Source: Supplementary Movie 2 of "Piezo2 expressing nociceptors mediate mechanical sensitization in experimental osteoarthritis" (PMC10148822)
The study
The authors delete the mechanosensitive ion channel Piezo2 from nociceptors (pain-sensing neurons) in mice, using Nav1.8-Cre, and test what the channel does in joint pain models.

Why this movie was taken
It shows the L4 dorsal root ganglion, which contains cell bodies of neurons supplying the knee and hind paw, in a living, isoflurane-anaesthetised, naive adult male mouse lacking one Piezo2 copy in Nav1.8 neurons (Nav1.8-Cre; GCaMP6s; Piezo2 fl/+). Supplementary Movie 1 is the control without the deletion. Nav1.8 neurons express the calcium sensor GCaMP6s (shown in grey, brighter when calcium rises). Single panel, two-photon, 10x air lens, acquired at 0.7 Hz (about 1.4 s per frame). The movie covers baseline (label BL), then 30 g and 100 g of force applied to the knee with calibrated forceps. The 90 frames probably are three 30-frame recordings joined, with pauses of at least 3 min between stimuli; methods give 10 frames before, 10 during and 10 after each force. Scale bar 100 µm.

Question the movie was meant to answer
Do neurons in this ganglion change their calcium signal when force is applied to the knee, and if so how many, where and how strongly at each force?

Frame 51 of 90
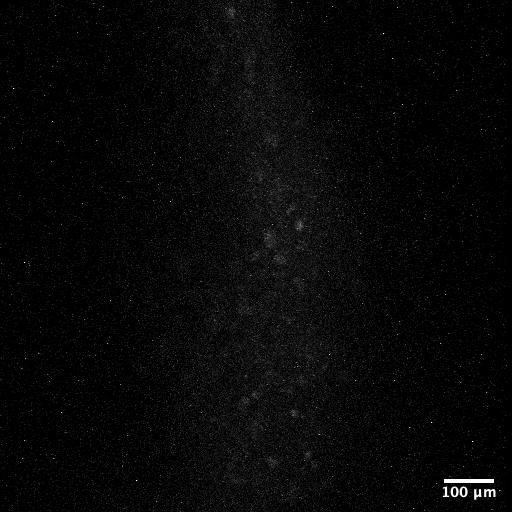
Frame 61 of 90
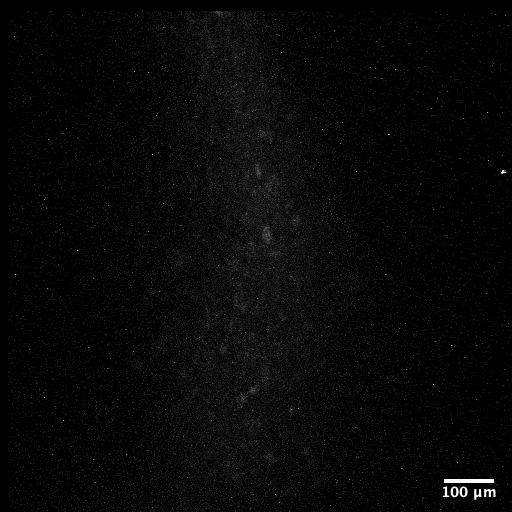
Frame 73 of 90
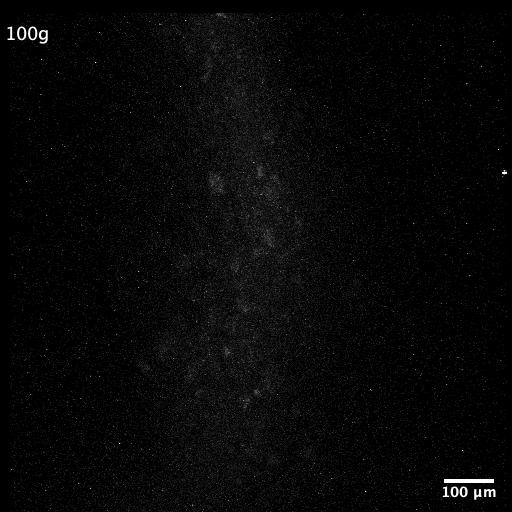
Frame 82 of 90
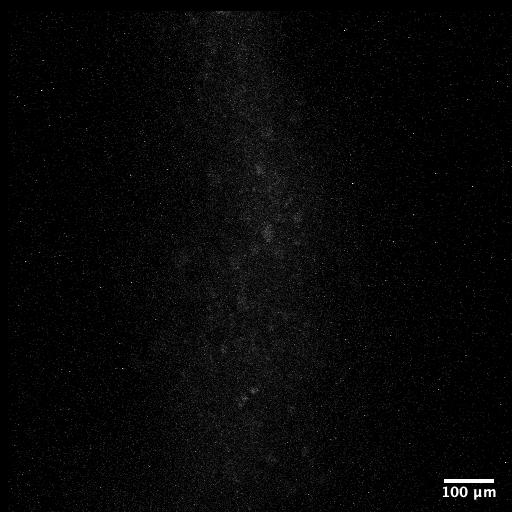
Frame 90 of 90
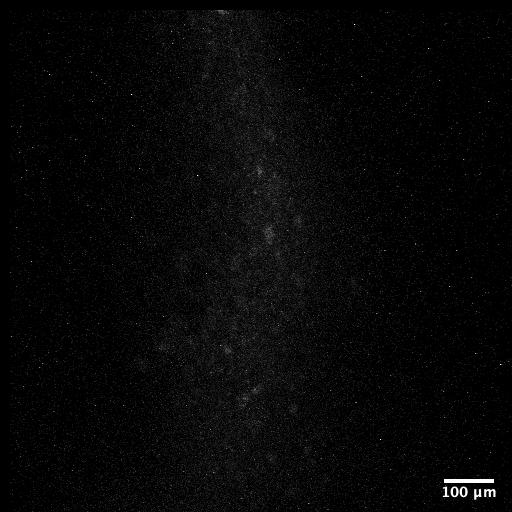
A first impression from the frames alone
A neuron dark at rest turns on at 100 g, declines while force is held, and is faintly visible again after release. Seen: this soma is absent at rest and during 30 g. It climbs over several frames from 71, peaks near 75, falls to about a third by 77 with the 100 g label still on, and is faintly visible again around 81-83. The rise begins before the ganglion is visibly displaced (73), and nearby cells do not rise with it. Known: GCaMP6s in DRG somata reports spike-driven calcium entry. Inference: a high-threshold knee afferent still signals with one Piezo2 copy. The ramped onset and early decline suggest slow recruitment followed by adaptation, possibly with a weak off-discharge. Displacement of about 30 µm during 73-77 could instead have hidden a continuing plateau.

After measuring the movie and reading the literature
One knee-responsive neuron flashes, fades, briefly returns
In a mouse lacking one Piezo2 copy in its pain neurons, one cell body that was dark at rest lit up when the knee was squeezed at 100 g, faded while the squeeze label was still on and flickered again around release; the paper already plots this cell, and tissue movement leaves it unproven that its firing really adapted.

What cannot be tested comes first: the movie has no static marker, depth stack, force record or repeat, so neither adaptation nor a release discharge can be proved from it.

What is seen is one neuron. A large soma at the left edge of the ganglion, invisible at baseline and at 30 g, begins to glow one frame after the 100 g label, peaks at frame 75, is at a third by 77 and nearly gone by 79-80 with the label still on, and is faintly lit again at 81-83. The return exceeds all 500 random positions. Contrary to the first reader, two other somata do flash at onset, at 70-71, and fade as this one grows.

Whether the fall is adaptation depends on focus. The registered frames show a step in their black borders at 77, exactly when the soma dims, and other cells dim or brighten then. Three of 38 cells chosen without looking at the hold lose as much at 77-78. At 79-80, however, none of the 38 loses as much as the target, which keeps 7% of its 74-76 level. I therefore favour real loss of calcium, about 65%, over a plateau hidden by movement, about 30%.

The release bump is weaker ground, about even. It is larger than leftover calcium should be, and 5 of 64 rising spots in the control movie rebound after release among neighbours of steady brightness. But frame 81 is distorted by motion, and all five control spots also rise when a recording starts, without any force label; the paper's control heat map shows those rises too. Brief bumps may thus follow handling or scan start. At 30 g, only one of the five rebounds clearly.

Phasic shapes are ordinary here: 24 of 64 rising control spots fade below 35% during the hold and 23 persist. Nothing can be said about Piezo2 dose from one mouse of each genotype.

The source paper already plots this cell. The white arrowhead in Fig. 2c marks it and the white trace in Fig. 2e carries the silence at 30 g, the ramp, the fall within the bar and the second bump. The text passages read discuss counts, area under the curve and size, not shape. Nearest outside result: phasic and phasic-tonic bone afferents, in which Piezo2 knockdown lowers firing but not the number responding. What is left as new is an unproven on-off reading of a published trace.

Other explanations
Hidden plateau (calcium stays high, soma leaves the plane at 77-80 and returns at 81-82): about 30%. For: step at 77, return at release, tail extrapolates back to about 17-22 grey levels at release with decay of 1.5-2 frames, 3 of 38 cells lose as much at 77-78. Against: 0 of 38 do at 79-80; left-edge neighbours brighten 1.18-1.47. Not excluded.
Static bright cell crossing the plane: under 3%. Would need a plane visited only at 71-76; field pattern at 71-72 is still near pre-force.
Spontaneous transient coinciding with force: about 3%. One neighbour was active before force; onset one frame after the label argues against.
Force sagging during the hold, or joint movement on release: untestable, no force trace.
Noise or misregistration: rejected.

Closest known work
Nearest: PMC10148822 (opened), the source, which plots this very cell; left over is only the reading of its shape.
PMC8320394 (opened): rat Aδ bone afferents are phasic or phasic-tonic under held noxious pressure; Piezo2 knockdown lowers discharge but not the number responding or threshold. Same: adapting deep-tissue mechanonociceptors that respond with reduced Piezo2. Differs: rat, bone, electrophysiology; release responses not found in the passages read.
PMC5898788 (opened, passages): in vivo DRG GCaMP6s, about 0.7 s decay after single spikes; no knee force.
PMC11017743 (opened, passages): movement artefacts can survive registration in L4 DRG imaging.
PMC5106201 and PMC11948904 (opened, passages): L4 DRG imaging with paw stimuli, and spontaneous activity of knee-labelled neurons; no on-off analysis in what was read.
Searches for on-off DRG imaging found nothing closer.

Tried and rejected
Noise: 0 of 500 random positions. Repeated frames and saturation. Misregistration. Gaussian width as a defocus test failed, fits hit their bounds once the cell dimmed. Whole-field pattern matching shows the focus change but cannot separate it from loss of calcium. Placebo of the on-off rule in the control baseline: 0 rising of 86 cells, so it gave no chance to test rebound. A Piezo2 effect on adaptation was rejected: one mouse per genotype, 7 against 64 detected responders, phasic cells in both.

